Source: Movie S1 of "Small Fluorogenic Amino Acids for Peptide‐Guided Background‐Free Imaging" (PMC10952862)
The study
The authors build small benzodiazole amino acids, put them into short peptides, and test these as probes for fluorescence and super-resolution (peptide-PAINT) microscopy. The dye is designed to be dim in water and brighter in non-polar surroundings.

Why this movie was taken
To follow a labelled peptide at a single synaptosome prepared from the brain of mice whose endogenous PSD95, a postsynaptic scaffold protein, is fused to HaloTag. Peptide 15 is the PSD95-binding sequence KQTSV with the benzoselenadiazole amino acid at its N-terminus. The single grey panel is presumably the peptide fluorescence; a separate SiR-HaloTag ligand marks PSD95 in other images. The frame is 18 by 18 pixels, with no label, clock or scale bar; frame interval and pixel size are not given. Many of the 6000 frames are repeats.

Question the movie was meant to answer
How does the peptide's fluorescence behave over time, and where in the field does signal appear?

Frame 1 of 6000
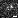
A synaptosome is a nerve terminal pinched off during brain homogenization and resealed, often with a patch of postsynaptic membrane and its density still attached. PSD95 is packed in that density, where its PDZ domains hold the C-terminal tails of receptors and channels. Peptide 15 probably mimics such a tail: in KQTSV, the final valine would fill the PDZ pocket and the threonine two residues before it would make the usual class I contact. Isolated PDZ–peptide contacts are generally weak and brief, so peptides should keep exchanging with the solution. The benzoselenadiazole is dim in water and should brighten when binding, or contact with membrane, shields it from water. The experiment asks whether this produces repeated flashes, and whether they return to the same places.

At the start, peptide signal is uneven: one strong patch lies near the centre of the field, with two weaker spots beside it, above a mottled background. This fits a few peptides in sheltered sites, but one frame cannot separate PSD95 binding from lipid adsorption, autofluorescence or noise, and no PSD95 channel is shown. The straight, saturated bar near the corner is probably a burnt-in scale mark, not peptide.

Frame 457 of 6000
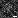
Peptide flashes repeatedly within one central area, presumably the synaptosome, and its bright states are short-lived, as expected if each molecule is sheltered only briefly before it leaves, bleaches or goes dark. The strong patch of frame 1 has weakened by frame 11. A much broader, stronger flash covers the centre at frame 51, absent at 41 and gone by 61; several peptides lit together, or one moving along membrane during exposure, would explain its breadth better than one blurred molecule. After a long lull, a compact flash at 381 is followed at 391 by a stronger one slightly to the side, both lost by 401, and a smaller one appears at 431. By 457 only weak, scattered spots remain.

This loss and return argues against steady autofluorescence or a permanently stuck peptide as the source of the flashes. Later ones need fresh peptide from solution or a dye recovering from a dark state. The lull is not fully dark: on average the centre stays slightly brighter than its surroundings, so dim visits or a faint resident glow probably continue.

The flashes peak at different places in the central area, so it may hold several sites, though membrane contact would look the same. Without a frame interval, binding lifetimes cannot be read.

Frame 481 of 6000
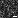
The synaptosome shows no clear peptide binding over this interval, and no new flash follows those near frames 381–431. Every spot is weak, and the pattern is reshuffled at frame 469 and again at frame 477, with nothing clearly held in place. Frame 481 looks the same as 477, most likely a repeated image, so its spots do not show a longer-lived bound state.

Flicker like this, spread over the whole field, is mostly what camera noise would give, perhaps with some light from peptide diffusing past or touching membrane too briefly to register. The quiet fits a dye that stays dim in water: peptide can remain in solution without raising a strong background, leaving gaps between flashes. It does not show that PSD95 sites are empty, since a bound peptide could be bleached or dark.

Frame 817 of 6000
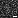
Peptide lights up twice in the central region and then at a separate place outside it. At frame 521 a strong, broad flash appears just beside the centre, absent at 511 and gone by 531. At 661 a smaller one lights the opposite side of the centre and is gone by 671. Both are brief, as expected of peptide visiting sheltered sites in a synaptosome, and they peak well apart, so the region probably offers several sites.

The third signal lies between the centre and the scale mark. It is absent at 751, compact at 761, much stronger at the same place at 771 and lost by 781. Its width and its presence in two successive images make a noise peak unlikely. One peptide could stay there across both images, or a second could join it.

That place lies outside the area used by the other flashes, so this peptide probably touched another fragment, the glass, or an outlying part of the synaptosome. Strong signal is therefore favoured at the centre but not exclusive to it, and this channel cannot separate PSD95 binding from nonspecific contact. Unbinding, bleaching or blinking could have ended each flash.

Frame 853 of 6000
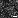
Peptide probably reached a sheltered site beside the centre and lit up there briefly. A broad patch appears at frame 841, absent at 829 and gone by 847, so this bright state lasted no more than about 20 movie frames. The patch spans several pixels, as light from one molecule should if optical blur exceeds the pixel size, so it is more convincing than the one-pixel spots at frames 829 (lower edge) and 841 (above the centre), which could be noise peaks. Two or more neighbouring peptides could also make it.

This is the first clear central flash since frame 661, and it lies near the place that lit up at 521. That fits fresh peptide visiting a synaptosome there, though not necessarily the same site. PSD95 binding and brief membrane contact would look alike at this resolution, and the flash could have ended by unbinding, bleaching or blinking. Frame 853 appears to repeat 847, so its weak spots are no evidence of longer binding.

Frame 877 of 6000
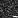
Peptide probably lights up in the central region twice in quick succession, so the flash at frame 841 now looks like the start of a cluster. A compact patch appears near the centre at frame 857, absent at 853. By frame 869 the strongest signal lies a few pixels lower, at the end of a curved patch whose upper part reaches the earlier spot. By frame 877 only flicker-level spots remain, so the lower bright state lasted fewer than 20 movie frames.

Two or more peptides at neighbouring sites would explain the elongated patch, as would one peptide moving along membrane during exposure. Its branched outline is not reliable structure, since noise and smoothing between coarse pixels could create it.

Returns this close together favour a local group of sheltered sites, such as a synaptosome, over isolated noise peaks. They could be new arrivals or one lingering peptide blinking, and they do not distinguish PSD95 from membrane.

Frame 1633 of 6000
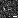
Peptide visits the central region often over this interval, and the flashes include the strongest so far. About one image in six shows a clear central flash, among them frames 971, 1081, 1131, 1291, 1391, 1421, 1551, 1591 and 1611. Most last for a single image, with only flicker in the next, ten movie frames later. Turnover this fast fits brief shelter followed by unbinding, bleaching or blinking, and continued returns fit exchange with solution or dyes recovering from dark states.

The peaks scatter above, below and to either side of the centre. At 1591 an intense, saturated patch lights one side and is gone by 1601; at 1611 a broad patch lights the area below and is gone by 1621. Scatter wider than one blurred molecule suggests many sites spread over the synaptosome, though membrane and PSD95 cannot be told apart. Dark holes within some patches are noise-sized and do not outline a vesicle lumen.

One strong signal lies well outside: at 981 a large patch appears near the field's edge, seen in that image only. It is probably peptide, or a passing aggregate, on something other than this synaptosome. The modest elongated spot to one side of the centre at 1633 may be a weak visit or noise.

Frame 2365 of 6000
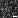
Peptide keeps returning to the central region, and visits are more frequent here than before. About one image in four shows a clear central flash. The strongest, at frames 1701 and 2071, spread over much of the centre; others appear at 1641, 1661, 1801, 1961, 1999, 2291 and 2311. At 1801 the flash sits above and to one side of the centre, and at 1999 a hooked patch just below the centre has a shorter patch beside it. The broader signals suggest several peptides lit together, though movement along membrane during exposure could also spread them. The hook and its dark gap do not outline the synaptosome.

Each flash soon fades: 1999 is reduced to flicker in the next image. Different parts of the region light in turn, which fits independent visits to many sites better than one resident dye blinking in place. The later part is somewhat quieter, yet small flashes return at 2291 and 2311 before only flicker is seen at 2365.

Turnover without steady accumulation fits reversible PSD95 binding, but membrane contact, bleaching and blinking could also explain it. Light-driven loss of sites has not yet reduced the visits.

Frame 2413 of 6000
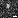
Peptide probably binds or inserts at a sheltered site just above the centre, giving a clear flash of ordinary strength for this synaptosome. At frame 2413 a patch about three by four pixels lights up where only flicker was visible at 2397, so it switched on between one image and the next. An onset this quick fits one or a few molecules switching from dim to bright as they leave water, or a resident dye recovering from a dark state. It does not suggest slow accumulation, although the brightening itself was not sampled.

Its width fits one emitting molecule blurred by the optics, but the two brighter ends could be neighbouring peptides. The patch overlaps the upper centre but reaches farther toward the upper edge than the flash at frame 1999, so the sheltered region probably holds several sites rather than a single PSD95 pocket. Membrane contact remains equally possible.

A fainter, diffuse patch just below the centre at frame 2373 is gone by 2381; it may be a brief, weakly sheltered visit.

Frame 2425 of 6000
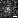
The peptide's bright state just above the centre ends quickly, and signal then appears slightly lower, within the central region. Most of the strong patch is lost between frames 2413 and 2417, so it lasted fewer than 20 movie frames in all. Unbinding, bleaching or blinking could each end it this abruptly. A narrower, dimmer patch remains about two pixels lower, overlapping the old patch's lower end. This may be a second peptide that stayed, a new arrival, or the same molecule shifted along membrane.

A compact bright spot also appears beside it at the centre, with a weaker one below. Their one-pixel size leaves noise possible, but the first is bright and lies where flashes have recurred. Together they fit exchange among neighbouring sheltered sites, though not specifically PSD95. Frame 2425 shows the same pattern as 2417, background included, so it is probably a repeated image and does not show longer binding.

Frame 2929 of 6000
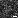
Peptide repeatedly floods the central region, with several flashes as strong as any before. A broad patch lights the area below the centre at frame 2501. At 2571 an intense, saturated patch appears to the upper side of the centre, absent at 2561; a dimmer one holds the same place at 2581 before it is lost by 2591. A further patch below the centre persists from 2671 to 2681. These two pairs are the clearest sign that some bright states can outlast one image, by a molecule staying put or by a second arriving at the same site.

The region then lights to one side above the centre at 2711 and across the centre at 2821, gone by 2831. At 2841 peptide brightens below the centre, well above it, and along a curved patch to one side, all lost by 2851. One blurred molecule could not cover that spread, so several peptides on PSD95 or membrane are likely, although a passing aggregate could give the same broad signal.

The area below the centre is reused, but flashes fall all over the region, so this need not be a privileged site. By 2929 only flicker remains, so occupancy is not building up.

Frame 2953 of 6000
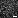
The synaptosome shows no clear peptide binding over this interval, so the broad multi-site signal of frame 2845 left no persistent bright population behind. Peptide that lit up then has probably unbound, bleached or gone dark, and the dye in solution stays too dim to replace that signal.

The nearest candidate for a visit is a short curved patch just below the centre at frame 2937, absent at 2929 and gone by 2949. It lies near the site that seemed to be reused at 2677 and 2845, so a brief or weakly sheltered peptide is possible. However, it is hardly brighter than spots elsewhere in the field, including one toward the upper edge in the same frame, and noise explains it equally well. The compact spots at 2949 are also at flicker level. They look unchanged at 2953, background included, so this is most likely a repeated image rather than peptide staying bound.

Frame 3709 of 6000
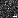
Peptide visits the synaptosome as strongly as before, then pauses for a long stretch and returns. Flashes near or below the centre appear at frames 3011, 3061, 3121, 3161 and 3191, with a weaker hooked patch at 3079. The two strongest rival any earlier signal: a compact, saturated flash beside the centre at 3141, gone by 3151, and a broad one at 3281, gone by 3291. The broad one probably holds several peptides; the dark gap in it is not synaptosome structure.

From 3291 to about 3621 no clear flash appears, although the centre stays slightly brighter on average than its surroundings. The sites are probably still present, with visits unusually rare or dim. A temporary fall in available peptide or a slight focus shift could explain this, as could chance, though so long a gap is uncommon at the earlier rate. The patches near 3583 are barely above flicker.

Peptide then returns above the centre at 3631 and to one side of it at 3641. Recovery this late shows that neither bleaching nor light damage had ended the visits, so exchange with solution or recovery from dark states continues; PSD95 binding remains unproven. The spots at 3709 could be noise.

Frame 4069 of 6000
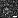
Peptide continues to visit the whole central region, ending this interval with a very strong flash just above the centre. Earlier, a diffuse patch lights the area well below the centre at frame 3821, and a broad one covers the centre at 3921, with smaller flashes around 3961. At 4009 an elongated, near-saturated patch runs from the centre toward the upper edge; in the next image it is gone, so the bright state lasted fewer than 20 movie frames.

The 4009 patch overlaps the area that lit up at 2413 and 3631, so peptide returns there, as it does to the centre and below. Its length and brightness fit several peptides on neighbouring sites better than one blurred molecule; a peptide aggregate, or movement along membrane during exposure, could also explain it. A flash this strong so late shows that the capacity to light up has not run down, though PSD95 remains unproven as the target.

A modest, diffuse patch near the centre at 4069 may be a weakly sheltered peptide. The smallest spots at 3769, 3829 and 4069 could be noise.

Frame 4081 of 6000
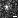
Peptide probably lights up again in the sheltered region just above the centre, soon after the strong flash at frame 4009 had faded. A compact, saturated patch is already present at frame 4077, where frame 4069 showed only the faint upper tip of the diffuse patch, so the bright state began within 8 movie frames. Its core, two to three pixels across, fits one strongly emitting molecule blurred by the optics better than the elongated 4009 signal did. It could be a fresh peptide or one left from 4009 that recovered from a dark state.

The two modest spots at 4069 still sit below it, within about a pixel of their earlier places. This makes weakly sheltered, lingering peptide there more likely than I allowed, though chance noise or blur from the new patch could contribute. Frame 4081 appears to repeat 4077, so it does not show longer binding. PSD95 and membrane contact remain indistinguishable.

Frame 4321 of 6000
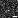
Peptide leaves or goes dark at the sheltered site above the centre, then lights other parts of the region in turn. The strong patch of frame 4081 is already lost by 4091, and it was absent at 4069, so this bright state lasted only some 20 movie frames. The modest spot seen at 4121 is no brighter than flicker, so it gives no support for a lingering peptide.

A brief flash appears toward the upper side at 4151 and is gone by 4161; a diffuse one follows near the centre at 4181. At 4281 an elongated patch brightens at the centre, absent at 4241, and at 4311 a broader one lights the area above and to one side. Two adjacent peptides, or one shifting along membrane, would explain the elongated shape, and the broad patch may hold several. By 4321 both are gone. The compact spot left just below the centre is bright but very narrow, so noise is as likely as a newly arrived peptide.

Nearby parts of the synaptosome thus light up at different times, which fits exchange with solution or independent blinking but does not identify PSD95.

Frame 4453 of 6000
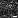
Peptide probably lights up again in the upper central region, this time with a dimmer glow spreading below it. At frame 4409 a saturated, elongated patch appears just above the centre, absent at 4387 and lost by 4431, so this bright state lasted fewer than 44 movie frames. It falls in the upper area used at 2413 and 4009, which strengthens the case for recurrent sheltered sites there. The glow covers several pixels around the centre, too broad for one in-focus molecule. It could come from several weakly sheltered peptides, from peptide moving along membrane, or from an out-of-focus peptide or aggregate.

The compact spot of frame 4321 is gone by 4343, so it gives no support for a lingering peptide. At 4453 two small spots appear above the centre, one within about a pixel of the 4409 peak. A return visit or a blinking dye is possible, but both spots are modest and noise remains plausible.

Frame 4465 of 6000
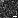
The synaptosome shows no clear peptide binding now, and the central region falls back to flicker. Both small spots above the centre at frame 4453 are gone by 4457, with nothing left at either place, so they give no support for a lingering peptide after the 4409 flash. A very brief visit or a blinking dye could still vanish this fast, but so would chance noise peaks, which now seem the simpler explanation.

A weak, one-pixel spot just below the centre sits near the sites used earlier, but spots near the field's edges and upper corner are as bright or brighter, so it is not evidence of rebinding. The central pattern at 4465 matches 4457, dark gaps included; this is most likely a repeated image, so the spot's persistence says nothing about binding time. The low signal again fits peptide that stays dim in water, without showing that PSD95 sites are empty.

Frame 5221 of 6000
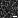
Peptide keeps flashing strongly in the central region until about frame 4961, and then the synaptosome's signal disappears almost at once. Up to 4991 about one image in four shows a clear flash, as often as at any earlier time. Peptide lights the upper side at 4521 and much of the centre at 4551. At 4881 a strong, broad patch lights the centre; others follow at 4911 and 4921 in different places, and weaker ones at 4941 and 4961. The modest patch at 4591 is one of the weaker candidates.

From 5001 to 5221 no clear flash appears. The faint average glow that the centre kept between flashes, even during earlier lulls, is also lost by about 5011, while the background and its noise stay the same. Visits have therefore stopped or become invisible, rather than being missed between samples.

So sharp an end after undiminished activity is hard to explain by gradual bleaching or wear of binding sites; in DNA-PAINT, light-driven loss of sites was modelled as a gradual exponential decline [PMC6321339]. The synaptosome detaching, a sudden focus or stage shift, or a change in acquisition is more likely. A sudden loss of peptide supply cannot be excluded.

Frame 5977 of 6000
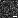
The peptide shows no visit to the central region over this interval, so the loss of signal that began near frame 5000 continues nearly to the end of the movie. None of the images examined, ten movie frames apart, holds a clear central flash, although about one in five did before the loss. The centre is also no brighter on average than the rest of the field, so not even dim or very brief visits are adding up there. Chance is no longer a reasonable explanation.

The best candidates elsewhere are an elongated spot well to one side of the centre at 5599 and edge spots at 5473 and 5977. All are about as narrow as noise peaks, scattered over the field, and no brighter than one another, so they do not show peptide moving to a new site.

The earlier lull after frame 3281 kept a faint central glow and ended with renewed flashes; this one has neither. A synaptosome lost from the field or focus, or a changed acquisition, fits that better than slowly bleached peptide or light-damaged sites, but the movie cannot show which. Before the loss, the signal came in transient returns to one region without accumulation, which fits reversible binding but does not establish PSD95 as the target.

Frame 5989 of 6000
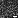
The synaptosome shows no clear peptide binding here, so the loss of central signal continues almost to the end of the movie. The brightest spots of frame 5977, near the field's edges, are gone by 5987, as expected of noise or very brief contact rather than held peptide. At 5989 the centre carries only small, weak spots, no brighter than those elsewhere in the field. One beside the centre lies about a pixel from a spot at 5977, but with the whole pattern reshuffled, that is too little to suggest a lingering peptide. Frame 5989 appears to repeat 5987, so its spots say nothing about binding time.

So short a stretch adds little by itself, but nothing in it suggests that visits are returning. Peptide left in solution would stay dim in water, so the low background does not show whether peptide is still present, the synaptosome has gone, or its sites no longer bind.

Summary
A synaptosome can keep a postsynaptic density, where PSD95 gathers the tails of receptors and channels. Peptide 15 probably mimics such a tail: a close relative, YKQTSV, leaves PSD95's third PDZ domain in about 0.4 s at 10 °C, with a dissociation constant near 0.4 µM [PMC7782867]. Its dye should stay dim in water and brighten when sheltered, so visits should appear as flashes.

Peptide flashed in the central region throughout the first 5000 frames. Clear flashes appear in about a fifth of the images examined, ten frames apart, with strong ones at 51, 391, 521, 1591, 1701, 2071, 2501, 2571, 3141, 3281, 4009, 4881 and 4911. Most were gone in the next image, and flashes in neighbouring images were no commoner than chance. Visits became commoner toward frame 2000, paused at 61–371 and 3291–3621, and recovered. A faint average glow remained at the centre in the pauses. Near frame 5000 both flashes and glow vanished abruptly, and neither returned.

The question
Peptide fluorescence is intermittent, without steady accumulation, and confined mainly to one rounded region. Flash positions spread over roughly five pixels, wider than a typical single flash of about three, so many places in the region light up. Frames 51, 1591–1611, 2571–2581, 2821–2851 and 4881–4921 show this best; 5011–5989 show the signal-free state. Strong signals clearly outside are rare (761–771, 981). Repeated return to one region fits reversible binding at a synaptosome, but without a PSD95 channel or a non-binding control peptide, membrane contact remains possible. Unbinding, bleaching or blinking could end a flash. Without a frame interval there are no absolute lifetimes or rates.

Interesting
The sudden end is the clearest change in the movie. Activity was undiminished until about 4961, and no flash is seen in the hundred images after 5000, while background and noise are unchanged. Gradual bleaching or light damage fits poorly. Loss of the synaptosome, a focus or stage shift, or a change in acquisition is more likely; the round frame number hints at the last. The companion recording of peptide 16 is 5000 frames long and still flashes near its end. Confidence in the loss is high, in its cause low. Acquisition records and the PSD95 image before and after would test it.

Peptide lit areas above the centre (2413, 3631, 4009) and below it (2501, 2671, 2841), but the flash positions fit one continuous spread better than two clusters. Clusters closer than about three pixels could be missed. PSD95 can form one or several nanoclusters per density [PMC4842999], so drift-corrected localization with SiR-HaloTag, and a peptide with a disrupted C-terminal motif, would test whether sites exist within the region.

Broad signals (51, 2841, 3281) suggest several peptides lit together; aggregates or chance overlap could also explain them. Confidence is moderate at 2841, where separate places light at once, and lower elsewhere. Brightness-step analysis and filtered peptide at several concentrations would help.

